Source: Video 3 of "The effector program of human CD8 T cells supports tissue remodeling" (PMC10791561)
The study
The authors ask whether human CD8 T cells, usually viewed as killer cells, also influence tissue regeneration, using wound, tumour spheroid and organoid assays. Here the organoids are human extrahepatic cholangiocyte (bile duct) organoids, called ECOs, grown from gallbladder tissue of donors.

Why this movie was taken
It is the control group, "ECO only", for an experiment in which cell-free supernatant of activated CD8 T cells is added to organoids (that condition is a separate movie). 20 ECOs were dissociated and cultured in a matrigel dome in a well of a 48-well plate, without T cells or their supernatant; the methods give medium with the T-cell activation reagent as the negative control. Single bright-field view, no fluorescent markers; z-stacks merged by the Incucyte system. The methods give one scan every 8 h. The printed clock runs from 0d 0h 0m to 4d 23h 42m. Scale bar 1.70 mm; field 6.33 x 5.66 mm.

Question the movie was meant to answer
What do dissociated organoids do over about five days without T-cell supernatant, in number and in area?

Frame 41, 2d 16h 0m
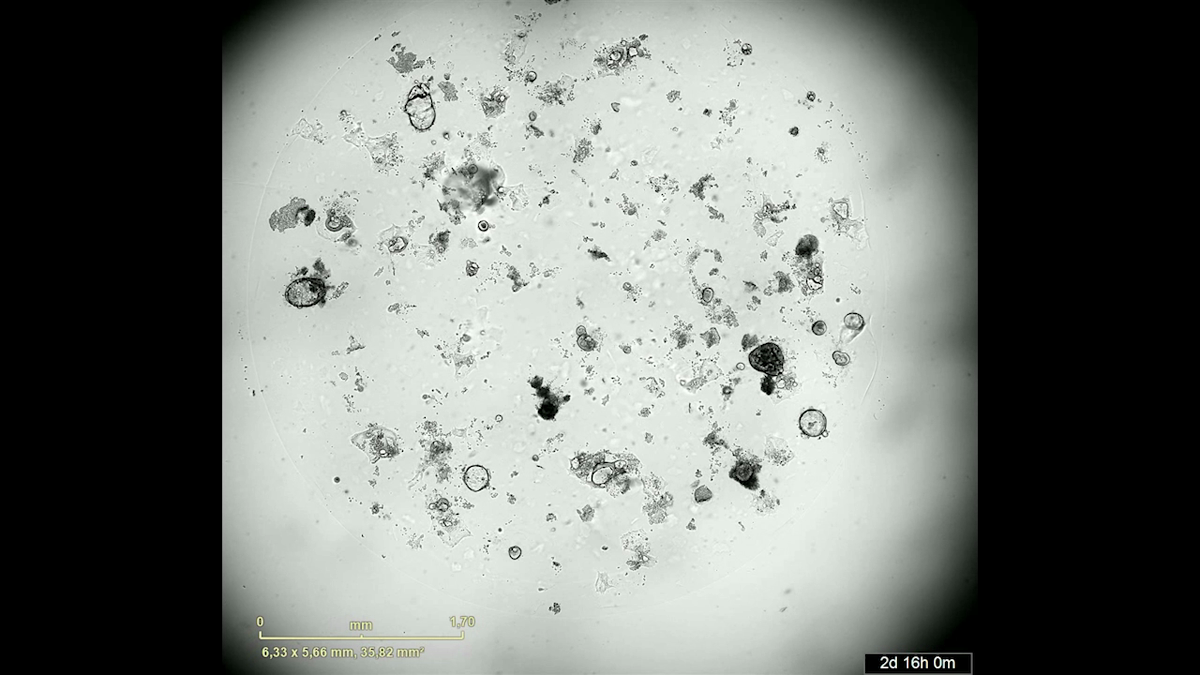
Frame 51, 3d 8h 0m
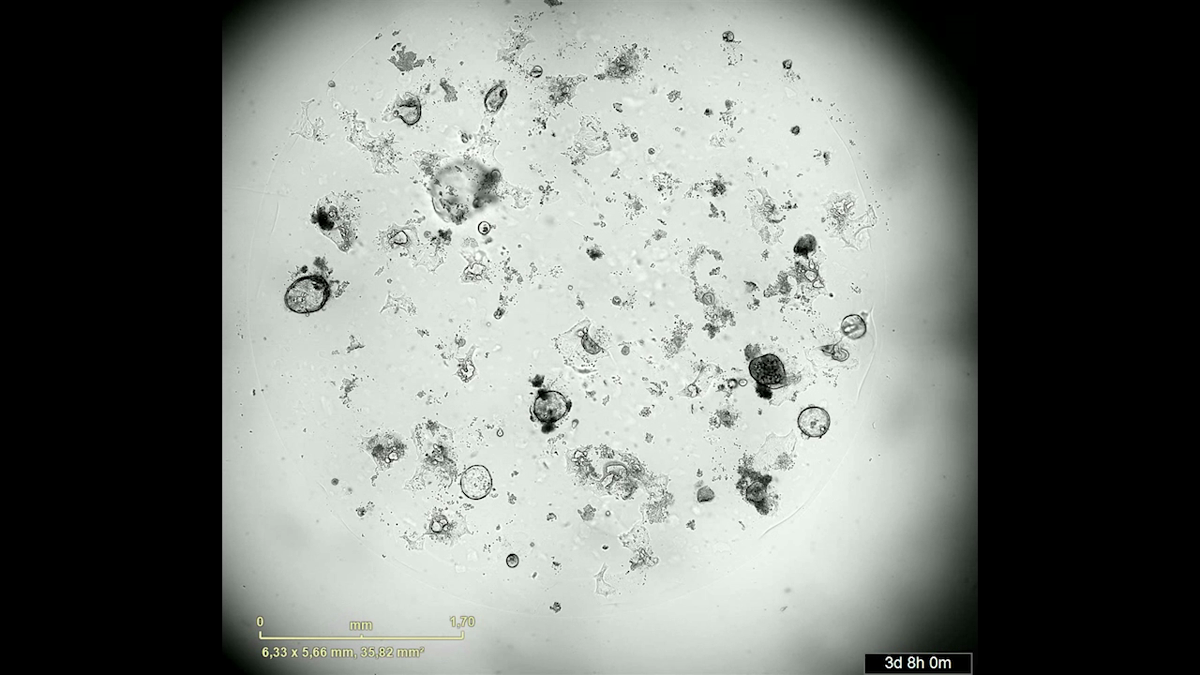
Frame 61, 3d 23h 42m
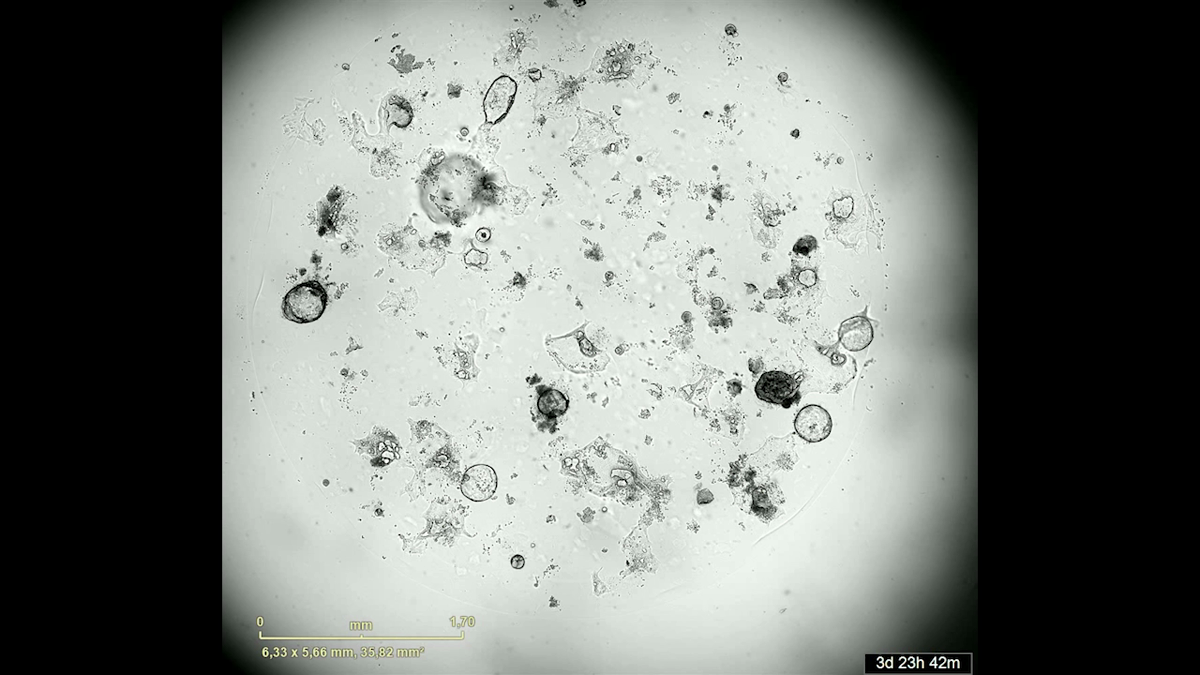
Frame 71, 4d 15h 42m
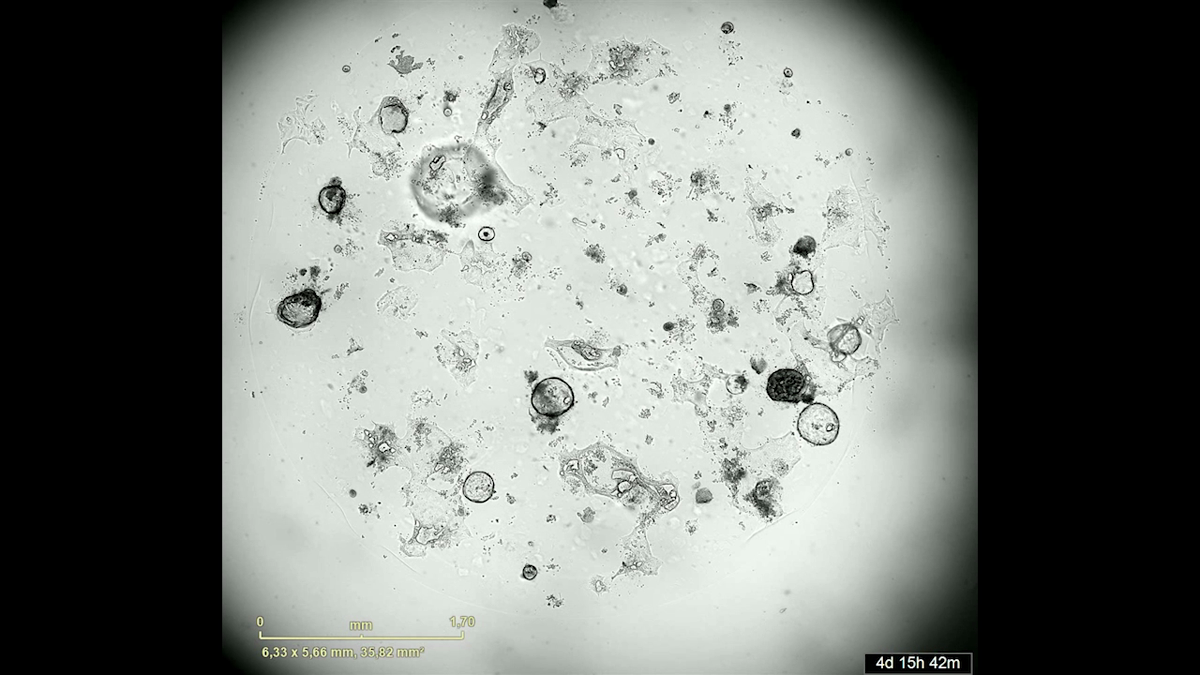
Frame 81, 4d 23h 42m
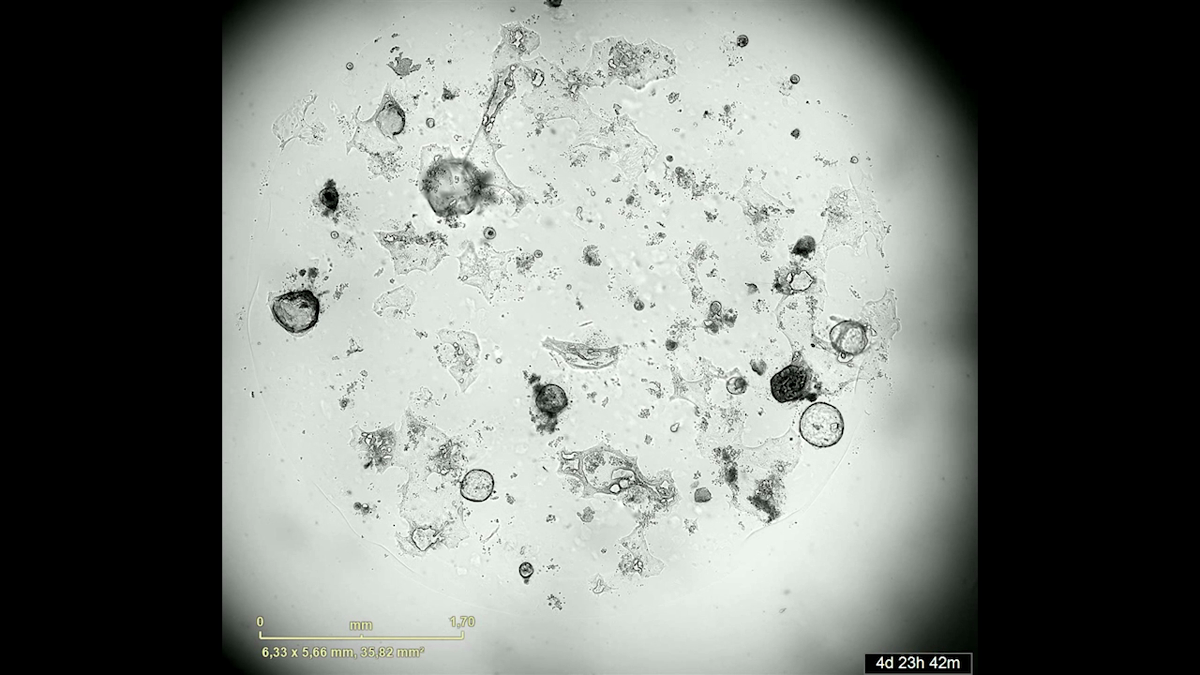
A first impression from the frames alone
A hollow cyst becomes a taut strip tethered to a neighbouring organoid. Seen: the cyst is a clear oval at 3d 23h 42m, a narrow strip pointing at the organoid by 4d 7h 42m, and stays a strip linked by a straight strand through the end. The oval's long axis already lies roughly along the later strip. Cysts elsewhere that merely leaked folded and refilled; this one did not refill. Inference: traction along a cell bridge may have stretched or opened the wall, giving a mechanical route from reversible deflation to permanent loss of the lumen. Two epithelial bodies may thus be starting to join.

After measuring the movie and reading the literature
Collapsed bile-duct cyst stretches along a cell bridge
One hollow bile-duct organoid, already touching its neighbour through a flat sheet that looks cellular, emptied and lengthened into a thin strip; the movie does not show that the neighbour pulled it flat.

First, what is missing: nothing in this movie tests force. There is no actin marker, no cut, no depth information and eight hours between scans; the one available test, tracking debris for matrix pull, was inconclusive. The case is one cyst in one well.

Some gallbladder fragments here swell into cysts and others flatten into thin sheets that look cellular. The event lies where these meet. The 85 frames contain 16 scans. Across the last four, the second upper cyst is a clear oval, 443 x 217 um, then a strip of 393 x 118, 484 x 110 and 635 x 120 um. That part of the first reading is right.

The history before it changes the meaning. A sheet from the large organoid neared the cyst at frame 53 and had joined it, in projection, at 58, when the cyst looked flat; it was refilled at 63. So one of two deflations while bridged reversed. The long axis was fixed by frame 53. The 'strand' is the free edge of a broad sheet, and its dark line appears only at frame 68, in the same scan as the final collapse. Which came first cannot be told.

Evidence is mixed on pull. The body made no lasting move towards the organoid, and its far end moved away, towards another sheet. But the centre did move 2.6 px towards it at frame 68 before returning, and the near tip moved 9 px towards it at the end. The strip then lengthened at constant width while its area rose, which fits spreading or stretching better than contraction.

Comparisons, picked by eye: of two bridged cysts followed, one stayed inflated. Two other cysts, A and B, lost their clear lumen into sheets without such a strand, though both touch neighbouring sheets. A second body became a spindle with no visible strand to an organoid. In Video 1 sheets thin to cords, and an apparently unbridged cyst refilled, which mildly favours the bridge mattering. The exact sequence was seen in none of three other movies.

My best explanation is an ordinary leak in a cyst already joined to a spreading sheet, its remnant held out between two attachments. Traction as the cause of lumen loss is possible and untested; permanence is not shown.

The source text and Figs 7 and S5 report number and area only. Rupture with refilling, fusion and duct-like retraction are published for related organoids, organoid joining in chicken gut, and cholangiocyte channels collapsing to cords. What is left is a single example. Ten-minute imaging with an actin marker and cutting the edge would decide.

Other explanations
1. Traction through the bridge caused lasting lumen loss (first reader), about 20%. For: the dark edge first appears in the same scan as the collapse; the axis points at the organoid; the strip lengthens at constant width; the centroid moves 2.6 px towards the organoid at frame 68 and the lower tip 9 px between 73 and 78; an apparently unbridged cyst in Video 1 refilled. Against: this cyst refilled once while bridged; the centroid shift reverses at 73; the other bridged cyst followed, at (855,325), stayed inflated through frame 78, so 1 of 2 bridged cysts collapsed for good. 'Lasting' is only 16 h.
2. Start of duct-like fusion, about 12%. For: sheets are continuous in projection; bright vesicles line the strip at frame 78. Against: no shared lumen by the end.
3. Matrix crease, debris or z-merge artefact, about 8%. For: the large organoid is out of focus, so contact in depth is unproven. Against: a textured sheet that grows over 4-6 scans; whole-field shift 2 px or less.

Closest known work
Nearest opened: PMC7903752, pancreas, liver and cholangiocarcinoma organoids in light sheet. Same: size oscillation modelled as rupture and refilling, organoid fusion, duct-like structures that form, retract and rupture. Differs: fusion by direct contact, duct-like structures inside a lumen. Left as new: one example of a cyst, joined to a neighbour by an external sheet, that stays collapsed as an aligned strip for 16 h.
PMC6514079 (opened): chicken intestinal organoids migrate, elongate and fuse in Matrigel; a ROCK inhibitor prevents fusion. Same: organoid joining. Differs: tissue, no collapsed strip.
PMC8787431 (opened): human intrahepatic cholangiocytes form branched networks in Matrigel/collagen; cell-lined channels collapse into cords. Same: cholangiocyte lumen to cord. Differs: engineered channels, collagen.
PMC10362172 (not opened, abstract): branching human cholangiocyte organoids.
PMC8115695 (not opened, abstract): tension in mammary organoid branches reorganises collagen.

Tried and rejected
Automatic segmentation took background as the body; discarded for hand outlines. Debris tracking for matrix pull inconclusive: 7-13 near-neck patches per step, mean radial motion +0.86, -0.38, -2.29, +1.68 px, positive being towards the organoid. The radial edge finder on the blurred organoid scatters by direction (median 404 um at frame 73, 325 um at 78), so its late shrinkage rests mainly on the pictures. Drift rejected as the cause: whole field 2 px or less; one local debris patch moved about 3 px at frame 78. Searches gave no direct match for a tethered cyst becoming a strip; PMC12771668 opened without use. No full census of collapses was made; the comparison cysts were picked by eye.

